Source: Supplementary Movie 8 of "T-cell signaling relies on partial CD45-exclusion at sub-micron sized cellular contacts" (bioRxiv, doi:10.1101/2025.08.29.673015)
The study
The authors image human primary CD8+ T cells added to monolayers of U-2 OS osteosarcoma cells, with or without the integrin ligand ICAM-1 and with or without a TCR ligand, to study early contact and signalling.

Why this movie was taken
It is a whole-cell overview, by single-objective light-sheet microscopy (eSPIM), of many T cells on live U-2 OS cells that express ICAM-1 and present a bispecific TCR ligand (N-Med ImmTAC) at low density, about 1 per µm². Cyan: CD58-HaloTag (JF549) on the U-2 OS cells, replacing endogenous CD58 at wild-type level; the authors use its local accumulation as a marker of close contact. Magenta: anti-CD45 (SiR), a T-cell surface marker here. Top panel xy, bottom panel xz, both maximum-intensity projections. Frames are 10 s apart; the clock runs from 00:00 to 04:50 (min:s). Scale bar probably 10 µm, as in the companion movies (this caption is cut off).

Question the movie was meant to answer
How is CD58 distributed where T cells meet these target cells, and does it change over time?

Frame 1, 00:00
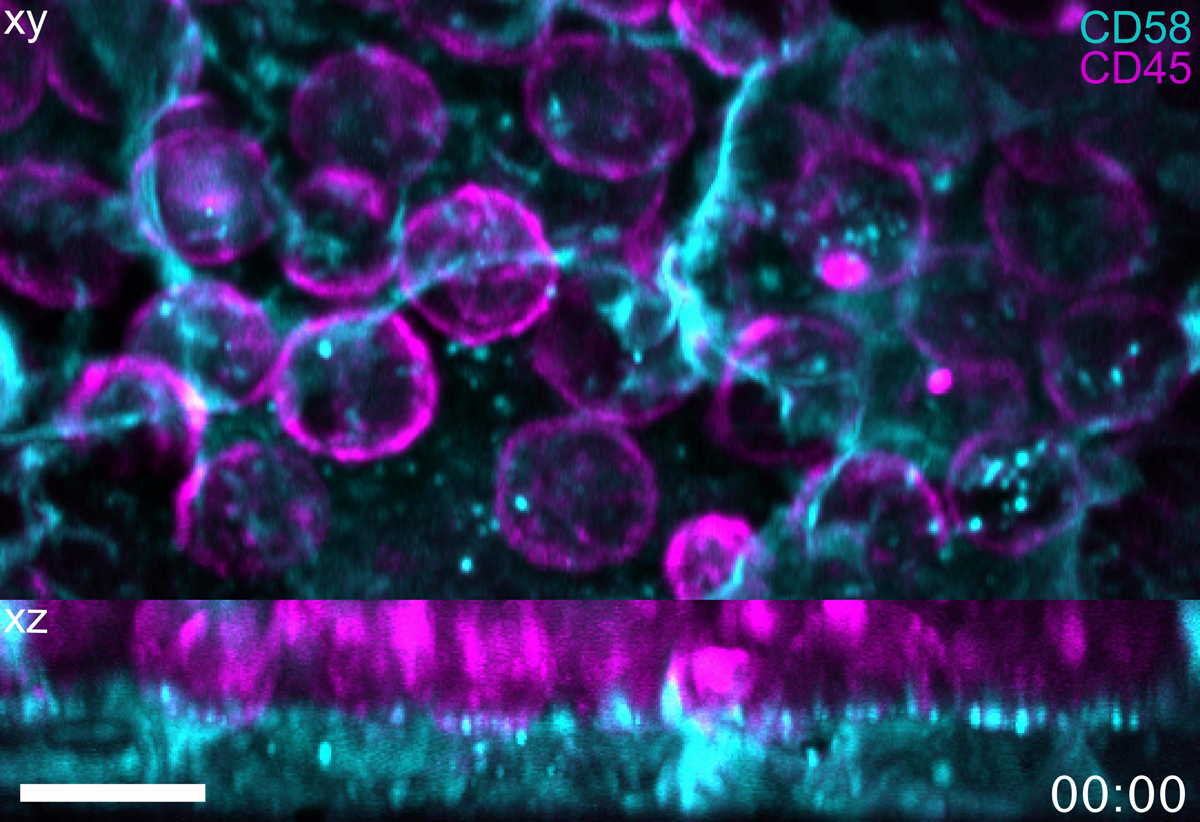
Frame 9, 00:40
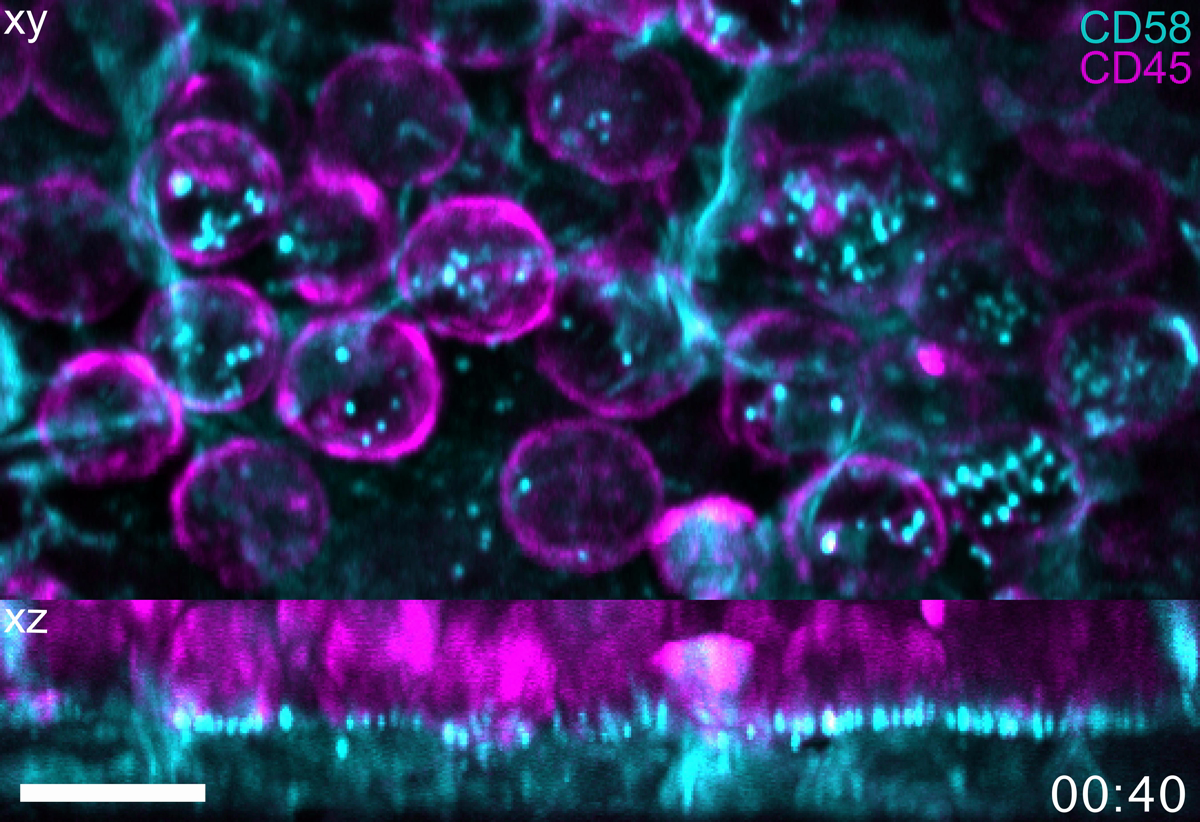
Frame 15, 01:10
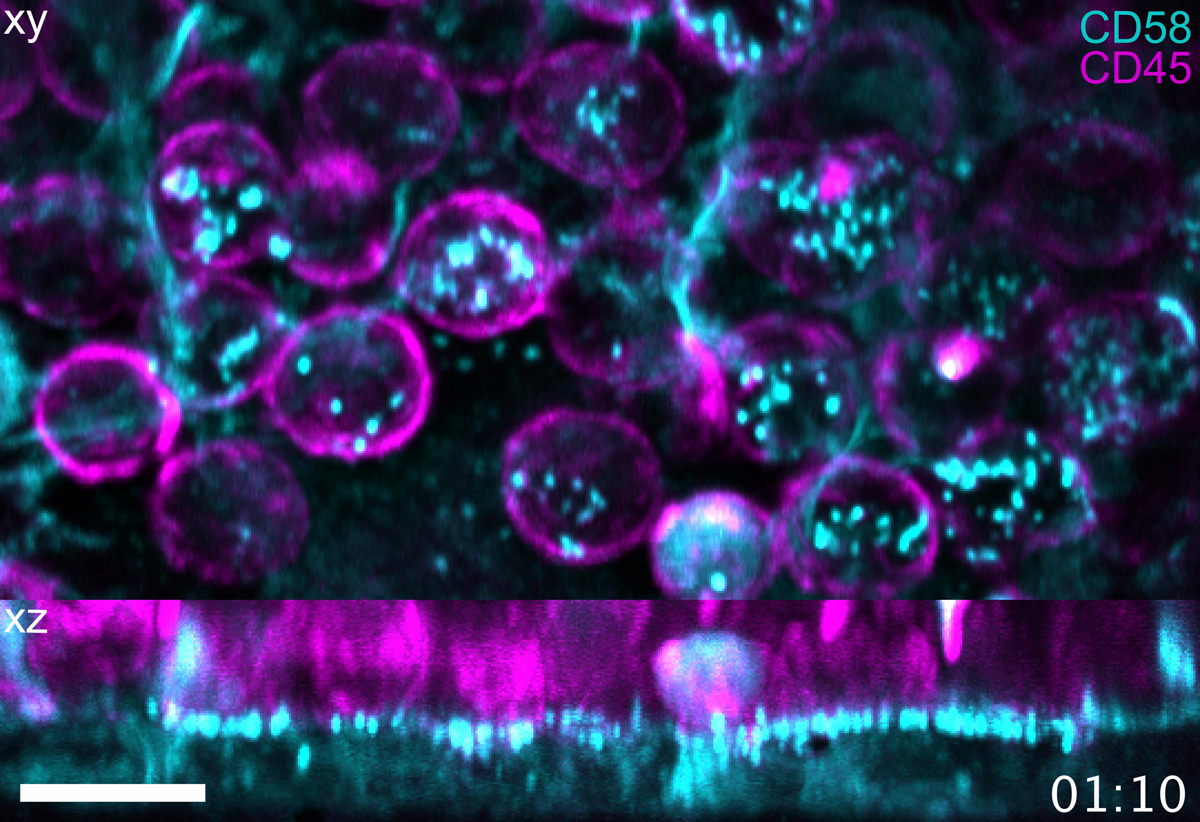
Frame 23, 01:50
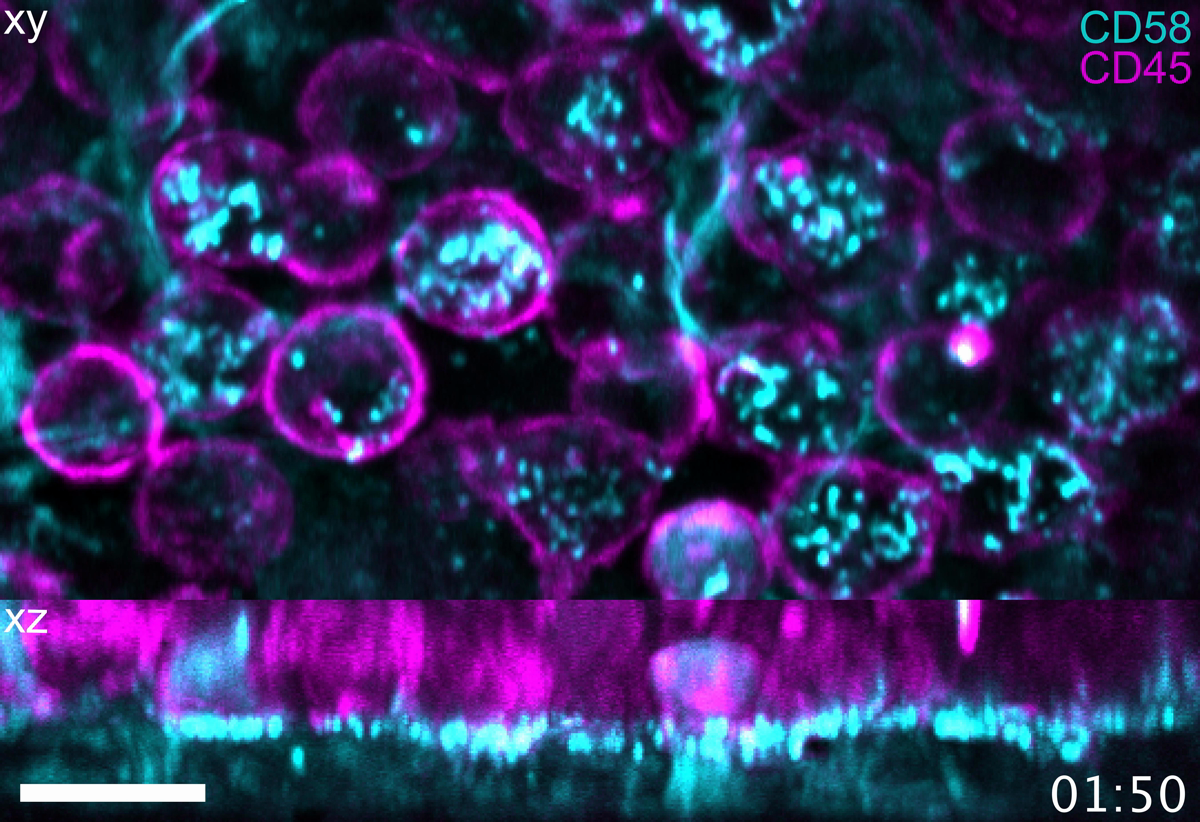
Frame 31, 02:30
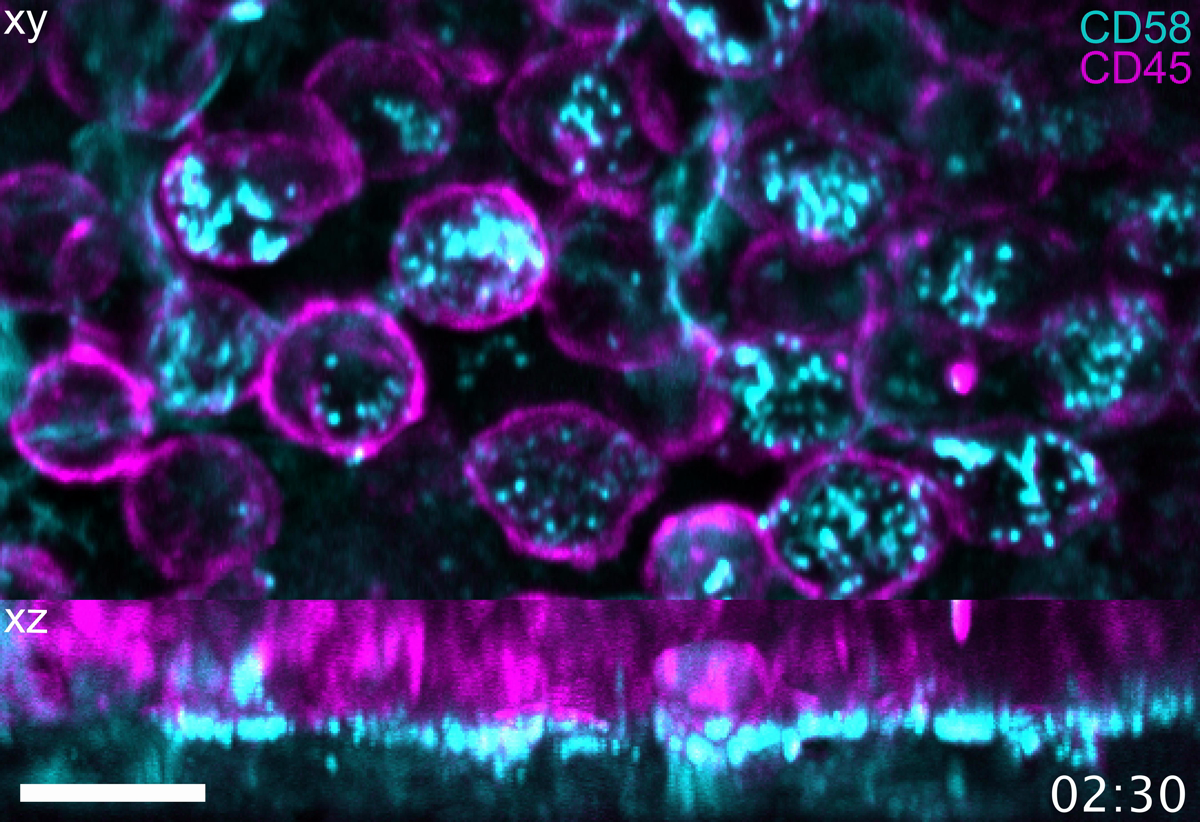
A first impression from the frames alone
Diffuse CD58 haze inside T-cell bodies seems to come before contact spots, and to decline once they form. Seen: the upper-left body holds diffuse CD58 signal at 00:00-00:20. Within about 20 s the haze clears and a tight group of bright CD58 spots appears in the same footprint. The lower body fills with haze by about 00:50-01:10, gains a bright CD58 patch from about 01:00, and loses the haze while the patch persists. Newcomers at 04:10-04:50 have faint haze and almost no spots. Inference: haze may mark a pre-contact state, such as a tumour bleb or lamella pressed against or around the T cell that collapses as CD2 traps CD58. Other readings are membrane carried from an earlier encounter, dye uptake, or tumour fluorescence scattered by a cell not yet flattened. The order in two cells, and the spot-free haze of newcomers, go beyond the earlier observation that haze exists. Only a few cells show it.

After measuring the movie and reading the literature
Haze inside T cells need not precede contact
A few T cells glow diffusely in the tumour-CD58 colour channel, but in only one of four such bodies followed did the glow clearly come before the first contact spot, and one brightened and faded with no spots at all, so the glow is more likely a background of unknown source than a step before contact.

T cells settling on tumour cells gather tumour CD58 into bright spots where the membranes touch. The first reader saw a diffuse CD58-channel glow in a few T-cell bodies and proposed a pre-contact state that collapses into spots.

First, the limits: the source of the glow cannot be tested here. There is no unlabelled control, second tumour dye, viability dye or raw z-slice, and only four hazy bodies could be followed.

The glow is real. In the body at the lower border it rises from 8 to 164 units by 01:10, then falls with a 51 s half-life; its spot is first seen by eye at about 00:50, during the rise. This one body fits the proposed order.

The other three do not. In the upper-left cell a spot is already present in the first frames, and the bright glow sits at the top of the imaged volume, micrometres above the spots. The xy panel is a maximum projection, so signals at different heights seem to replace one another. In Movie 4 (ICAM-1, no TCR ligand) one body gains spots and glow together, with glow at 75 while spot area has reached 3981 px. Another brightens from 15 to 70 and fades to 30 without accumulating spots; the same measure detects spots next door. So glow came clearly first in 1 of 4 bodies, and trapping of CD58 is not needed for it to fade. Glow is also visible in Movies 3 and 7, where the order was not tested.

Some results go against my own reading. Glow does fall after spots appear in 3 of 4 bodies. In the three bodies that brightened, CD45 did not rise in step, so cells moving into view is not a full account. Fading rates differ (51 s, 104 s, and 173-250 s across Movie 4's upper zone), and the slowest is no faster than tumour signal loss there, so uniform bleaching is not shown.

I still favour a background in the JF549 channel filling some T-cell bodies, at about 60%. Interior cyan with CD45 at the rim in the lower body, and widespread glow without ligand, support it. Autofluorescence, nonspecific dye, dye entry into a failing cell, scatter and tumour membrane remain open.

Supplementary Fig. S5h prints this field with the hazy bodies unmarked; S4o shows the Movie 4 case. Passages searched do not discuss the haze. The nearest paper opened, PMC10036606, covers the contacts, not the haze. Low score: a real but unidentified signal, and an order that four bodies do not support.

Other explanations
Compromised or dying T cell taking up residual dye, about 12%. For: the lower body is small, CD45-bright and fills over 70 s without CD45 gain. Against: dead cells were removed and dye washed out; it later keeps a CD58 patch. Untested: no viability dye.
Tumour bleb or lamella collapsing as CD58 is trapped (first reader), about 8%. For: the order in 1 of 4 bodies, and a bright tumour column below it with haze on that side early. Against: haze faded with no spots in 1 of 4, and rose with spots in another. Untested: no second tumour dye.
Tumour light scattered or blurred by a round cell, about 8%. For: haze fades as cells settle. Against: cell-shaped boundary; large changes while the tumour layer below changes slowly.
A T-cell physiological change in intrinsic fluorescence on contact, about 5%. For: rise then decay in three bodies. Against: no ligand is needed in Movie 4; no evidence on the fluorophore.
Membrane from an earlier encounter, about 4%: rim or puncta expected.
CD45-SiR bleed-through, about 3%: against, cyan and CD45 differ in time and place.

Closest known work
Nearest opened: PMC10036606 (passages), T-cell microvillar close contacts stabilised by CD2/CD58 on bilayers. Same: the contact spots. Differs: bilayers and TIRF, no haze in the passages returned. What is left as new: only that some T-cell bodies carry a transient haze of unknown source.
Abstracts or openings only: PMC11969063 (close-contact review); PMC8218816 (CD58 review); PMC6271172 and PMC9373304 (autofluorescence confounds probe measurement and bleaching kinetics can separate it). Same principle as offered here, different cells and probes. Four searches found no paper on a pre-contact CD58 haze.

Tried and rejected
Spot counting in the lower-border body failed: the tumour column already counts as 416 px at 00:00, so its spot onset is by eye. Upper-left spot area is contaminated by the tumour edge (1304 px at 00:00), and its xz window is invaded by a rising tumour process after 00:50. Cyan-threshold diameter of the lower body (2.5 to 6.3 um) exaggerates swelling; the CD45 outline changes less. Line profiles of newcomers, upper-left and Movie 4 bodies are mixed by overlap and were not relied on. Movie 4 lower-left xy CD45 is near or below zero after unmixing and is unusable. 'Cells simply enter the volume' was my first account and is rejected as a full explanation because CD45 did not rise with haze. Bleaching as the single cause is not established: half-lives differ.

